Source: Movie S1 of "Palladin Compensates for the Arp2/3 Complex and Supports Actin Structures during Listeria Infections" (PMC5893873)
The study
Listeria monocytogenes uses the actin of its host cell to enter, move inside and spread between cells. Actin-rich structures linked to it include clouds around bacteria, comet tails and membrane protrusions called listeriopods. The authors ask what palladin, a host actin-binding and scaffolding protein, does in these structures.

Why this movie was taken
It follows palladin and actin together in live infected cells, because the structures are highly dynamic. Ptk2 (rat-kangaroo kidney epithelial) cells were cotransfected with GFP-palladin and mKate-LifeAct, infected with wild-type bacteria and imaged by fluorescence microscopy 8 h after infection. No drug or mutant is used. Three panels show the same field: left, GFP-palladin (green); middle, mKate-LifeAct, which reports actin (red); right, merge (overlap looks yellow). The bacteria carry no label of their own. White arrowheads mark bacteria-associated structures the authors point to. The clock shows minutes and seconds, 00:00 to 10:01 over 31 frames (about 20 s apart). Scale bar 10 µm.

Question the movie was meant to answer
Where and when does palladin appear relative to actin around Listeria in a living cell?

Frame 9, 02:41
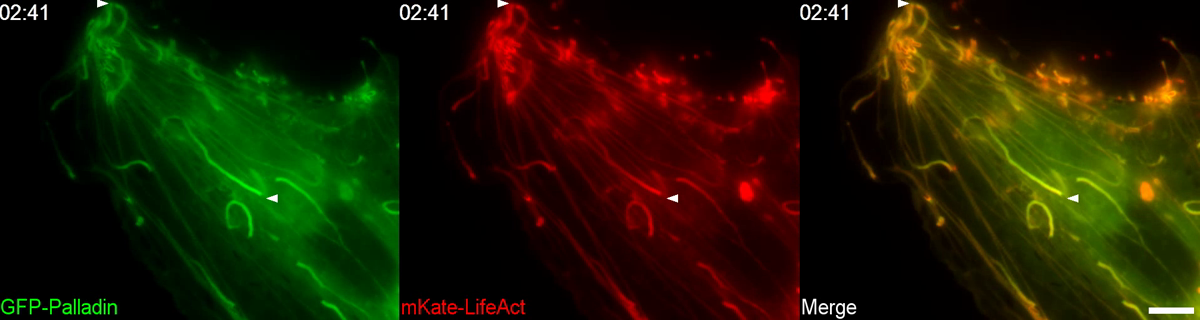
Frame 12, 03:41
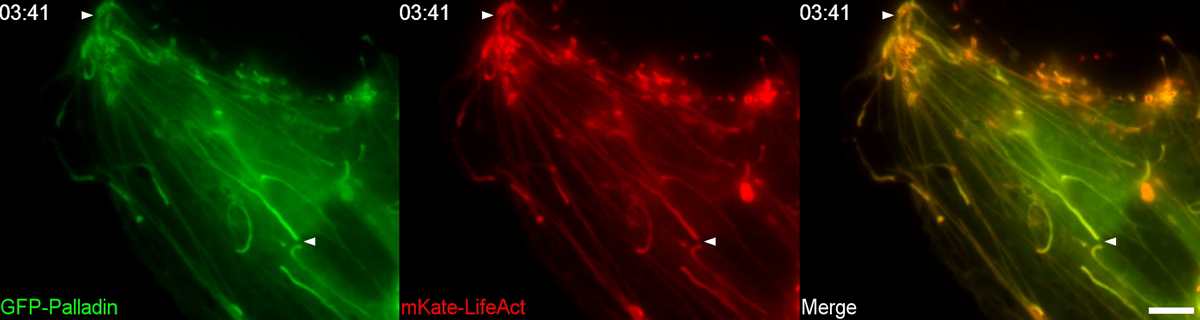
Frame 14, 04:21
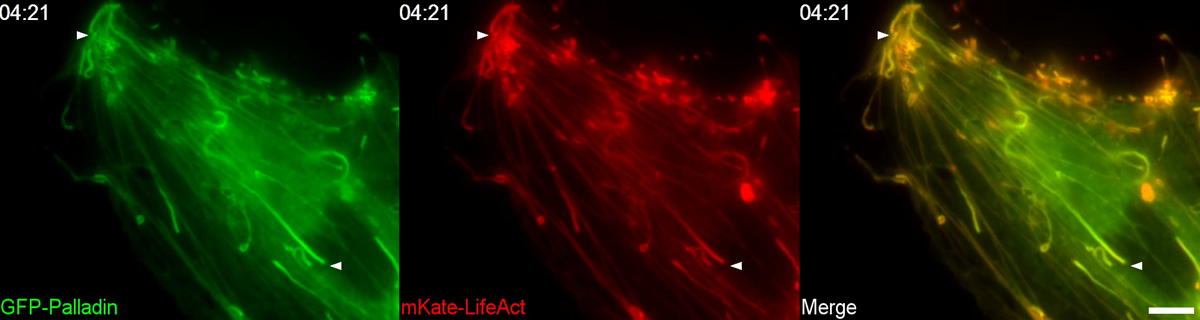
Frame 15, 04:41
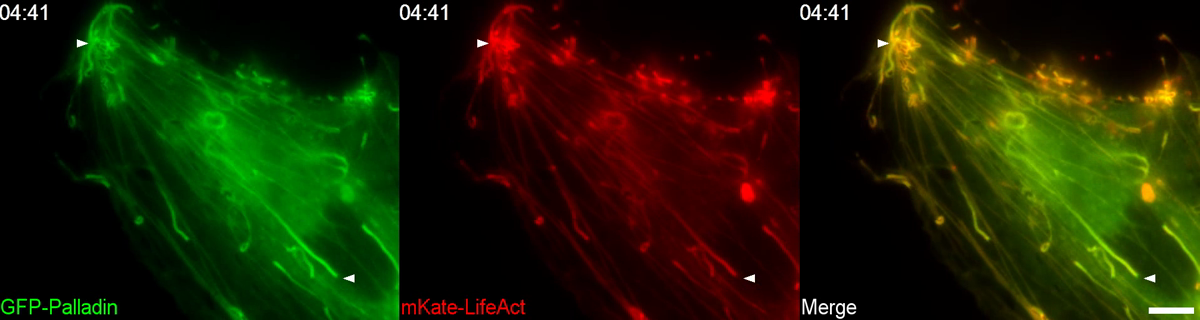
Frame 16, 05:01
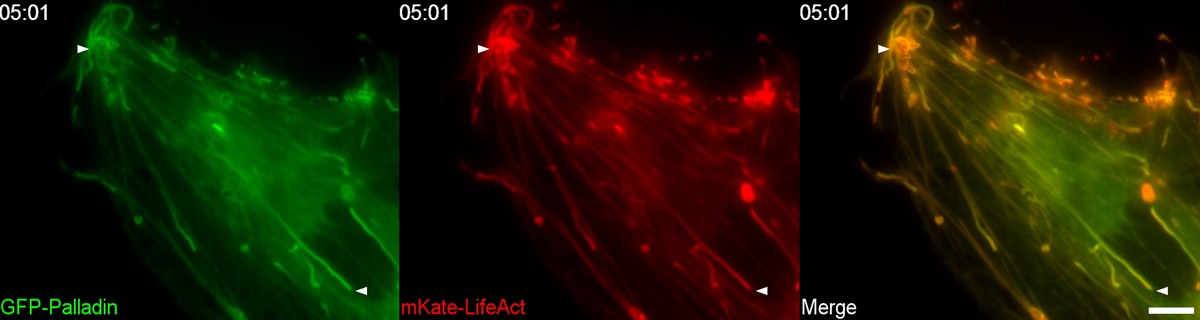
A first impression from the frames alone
The bacterium noted as stalled at the arrowed tail's track may have dived out of focus and resurfaced as the separate hooked tail that forms the first large ring. Notes 4 and 5 treat the stalled opposing tail and the new spot, hook and ring nearer the narrow end as unrelated. At 02:41 to 03:21 a broad, blurred streak carrying palladin runs from the apparent stall point toward the narrow end. By 03:41 it is a narrower line ending at the spot that becomes the hook (04:01 to 04:21) and closes into a ring (04:41). The gap is roughly 15 µm in about 60 s, by eye about 0.25 µm/s, a normal motor speed here. The inference is that the motor never stopped and that an apparent stall plus an apparent new tail are one bacterium changing depth. This would weaken the physical-interference reading and remove one case of palladin being present at tail onset. A blurred arc deeper in the cell at 02:01 to 02:41 is an alternative source for the streak.

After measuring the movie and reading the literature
Blurred streak belongs to a different, deeper bacterium
In this one event, the blurred trail thought to show a stalled Listeria diving and resurfacing was already there before the stalling bacterium arrived, so it was most likely laid by another bacterium.

The first reader proposed that a bacterium which seemed to stall on meeting another's comet tail had dived, kept running, and resurfaced as the tail forming the first ring. The decisive tests, labelled bacteria and z-stacks, cannot be run here; everything below concerns tails in one event in one cell.

The streak is real. It carries palladin and LifeAct together and lights up segment by segment toward the narrow end at frames 9, 10 and 11, with overlay arrowheads masked and with three flank widths. It is 1.4-2.3 µm wide where in-focus tails are 0.9-1.0 µm, so it is probably out of focus.

The order of events decides whose tail it is not. At frame 9 (02:41) the first streak segment is bright in both channels, while the opposing tail has barely reached its last segment and the cytoplasm between them is dark. The tips are 5.9 µm apart. In all three intervals ending at frames 8, 9 and 10, two separate fronts add tail at once. A tail that exists before a bacterium arrives was not begun by it. Tracing the streak back to the blurred arc of frames 7-8, the alternative the first reader named, is likely but weaker, because an arrowhead sits beside the streak's head at frame 8.

The opposing tip then behaves as if it stops. It drops from 0.15 to 0.03 µm/s between frames 10 and 11, and a dot fades in place to frame 19. Against this, the gap fills at frame 10, so the bacterium could have left along the existing streak and the dot could be a remnant. That would need 0.40-0.45 µm/s, about three times its speed. I put the dive reading at about 5%.

Which bacterium made the ring is unresolved. The streak and a second blurred tail from upper left converge near (228,139) at frame 11. At frame 12 a spot, which makes the ring, and a crossbar appear. Signal is more continuous from streak to crossbar than from streak to spot, but at frame 13 the hook joins the streak. A focus arrival and a fresh start cannot be told apart, so this ring is not clean evidence of palladin at tail onset.

The paper uses the movie for colocalization; the passages read and Figs 1-4 show nothing on stalls, crossings or depth. Pauses are known in Listeria motion, though at millisecond and nanometre scale. The cause of this halt is untested. The result is a tracking ambiguity, resolved mostly against the proposal.

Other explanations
1. The opposing bacterium dived and resurfaced as the ring (the finding): about 5%. For: it stops in focus near the streak, and the two touch from f10. Against: streak first, dark gap at f9, persisting dot, speed 2-3 times its own.

Ring maker, if not the opposing bacterium (1 event, rough shares of the rest):
2. The descending upper-left bacterium turned and made the ring; the streak made the crossbar arm: about 40%. For: streak-to-crossbar continuity at f12. Against: tracks overlap in blur at f11, and the turn is not seen.
3. The streak bacterium made the ring: about 35%. For: (228,139) to (218,113) needs 0.31 µm/s, near its own speed; at f13 the hook joins the streak. Against: the dip before the spot at f12.
4. A fresh start or another bacterium rising into focus: about 20%. A compact spot at f12 fits either and they cannot be told apart.

5. Display or stage artefact making the streak: under 2%. No drift, both channels agree, and the result survives arrowhead masking. The background rise in f13-f15 and drop at f16 (green mean 51.1 to 38.5) come after the decisive frames.

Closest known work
PMC532387 (opened at passages) is nearest on the stall: it models Listeria motion as runs and pauses and cites measured pauses of milliseconds with nanometre steps. Same: pausing is ordinary. Differs: the halt here lasts at least 80 s (f11-f15) at micrometre scale. PMC2699634 (opened at passages): 'large stalls and hops' in simulated bacteria. PMC6363384 (opened at passages): spread between cells; no single-tail crossings in the passages read. PMC5893873 (source, opened): same movie, colocalization only. Left as new: nothing established; a halt at a tail crossing (1 event) is only suggestive. Title/abstract searches returned no paper on tail crossings or on tracking a Listeria through depth.

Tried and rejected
Kymographs along fixed paths were contaminated by the arrowed tail and overlay arrowheads. The first segment contrasts and first new-material centroids also included arrowhead pixels: strongly negative f7 values and the f8 component at (263,194). Both were redone with arrowheads masked, three flank widths and a random-segment comparison; the order of events held. A red/green tip offset as a heading cue was not usable on blurred tails. The second ring (f18 on) growing from the stalled dot was rejected: it starts at (245,152) while the dot is still visible at (252,168).

